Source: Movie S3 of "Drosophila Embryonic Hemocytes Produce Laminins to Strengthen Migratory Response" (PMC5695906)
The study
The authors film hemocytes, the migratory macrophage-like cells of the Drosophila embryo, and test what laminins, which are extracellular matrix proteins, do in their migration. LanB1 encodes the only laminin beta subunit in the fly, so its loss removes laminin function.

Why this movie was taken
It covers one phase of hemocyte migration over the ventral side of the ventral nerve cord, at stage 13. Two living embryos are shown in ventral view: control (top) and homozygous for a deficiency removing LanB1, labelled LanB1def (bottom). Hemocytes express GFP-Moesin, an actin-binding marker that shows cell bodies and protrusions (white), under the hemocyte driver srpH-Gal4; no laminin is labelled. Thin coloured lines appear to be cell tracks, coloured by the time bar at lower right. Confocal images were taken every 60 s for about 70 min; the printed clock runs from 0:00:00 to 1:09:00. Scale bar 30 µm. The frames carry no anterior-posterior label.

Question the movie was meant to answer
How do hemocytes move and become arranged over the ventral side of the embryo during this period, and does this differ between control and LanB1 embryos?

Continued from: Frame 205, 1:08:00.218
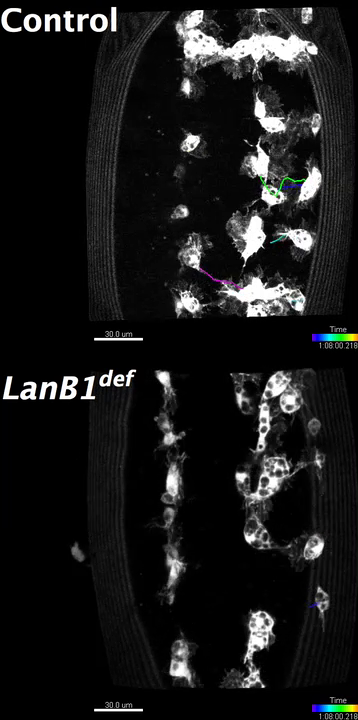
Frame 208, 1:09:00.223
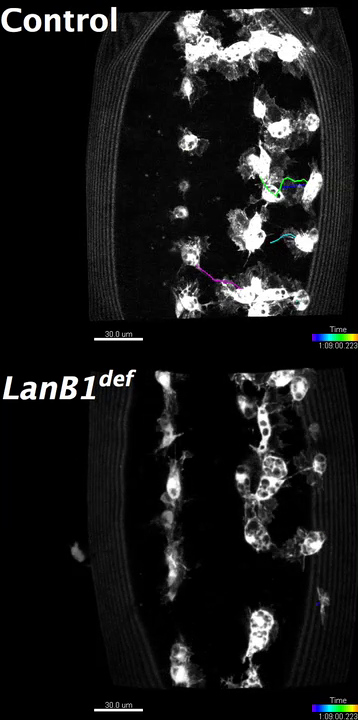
Control hemocytes finish as three loose rows along most of the imaged length, but at both ends a dense transverse band of cells still bridges the rows. In the last minute a tracked lateral cell draws in its inward-facing process and shifts about 4 µm outward, a joined midline pair opens a gap, and the axial cell's tail thins to a faint thread. Contraction and rear release probably drive all three; contact repulsion may set their direction, but this movie never isolates it.

Laminin-deficient hemocytes also occupy a midline and two lateral rows, so exit does not need laminin. The elongated chain cell separates from the one above it, and the edge cell tethered to the clump below rounds up. One lateral row is a nearly continuous string and some midline cells remain clumped, but cell-body signal near the midline has fallen to about the same share in both embryos (roughly 55%, from about 70% at the start).

The best-supported difference is thus how far cells spread, modest and probably from weak matrix adhesion; a difference in final spacing is not established. The control's brighter signal exaggerates its thin lamellae, and with one embryo each, a speed difference cannot be judged by eye. The deficiency may also remove neighbouring genes.

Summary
Hemocytes crawl by extending actin-rich lamellae over matrix and pulling in their rear. In other work, lateral exit coincides with loss of the Pvf attractant at the midline, and contact repulsion can account for the spacing into rows (PMC4194352). In the control, the file was nearly continuous at 0 min, with about six cells beside it. Cells moved outward by 7-12 min, often in bursts as tethered rears shortened. From 17 to 58 min, overlapping masses resolved into single cells, but many turned back or renewed contacts, so spacing emerged from repeated exchange rather than one-way exit. Loose midline and lateral rows remained at 69 min, bridged by dense bands at both ends.

Laminin-deficient hemocytes started as midline clumps, with about as many lateral cells as the control. New exit was clear by 17 min and the chain fragmented by 27 min. Some exits reversed: an edge cell returned about 15 µm inward to the midline cells at 54-59 min. Lamellae formed but were generally smaller, and some shrank into strands at 62-64 min. One lateral row ended as a nearly continuous string, with some clumps at the midline.

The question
The movie answers this partly. It shows that control hemocytes move from a midline file into three loose rows (0, 27, 42 and 69 min), and that LanB1 hemocytes also occupy the midline and both flanks (42-69 min). The share of cell-body signal near the midline falls alike, from about 70% to 55%, so laminin is not essential for lateral exit. Midline clumps were larger in LanB1 early on (0-21 min), but clumpier final spacing is not established. The remaining visible difference is in quality: LanB1 cells have smaller lamellae and more thin processes (42, 58 and 69 min). Loss of laminin impairs hemocyte migration in other work (PMC4194352), but a reduction in speed or persistence is neither shown nor excluded here; it needs tracking in many embryos. One embryo per genotype, unequal signal, possible staging differences, dim edges and the deficiency's other genes limit the comparison.

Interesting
1. Laminin-deficient hemocytes can make broad lamellae but may keep them poorly: one spread by 62-63 min and was in strands at 64. Weak integrin-mediated grip could explain this; in other work, loss of integrin slows hemocytes and destabilizes their microtubule arms (PMC4194352). Confidence is low to moderate, because control lamellae also collapse and brighter signal exaggerates thin ones. Measure lamella area and lifetime at matched brightness, image integrin adhesions, and restore LanB1.

2. Contact responses in control hemocytes often look one-sided: one cell withdraws while its partner spreads toward it (24 and 58 min). In other work, colliding hemocytes couple their actin networks, build tension and retract their lamellae together within about 20 s (PMC4398973). Sampling every 60 s could miss a paired recoil, and tension release may be part of repulsion rather than its alternative. Confidence is low. Test with faster imaging of many collisions, with actin and microtubule markers, and by laser-cutting bridges.

3. Hemocytes in both embryos contain large vacuoles, which are especially conspicuous in LanB1 cells. These are probably phagosomes; more corpses, slower digestion or simply easier visibility could explain the difference. Large vacuoles are also plain in unsaturated control cells of another movie from this study. Excess uncleared corpses slow these macrophages in other work (PMC6516643), so a heavy load might also impair spreading. Confidence is low. Count corpses with apoptotic and lysosomal markers, then compare speed and lamella area by load.

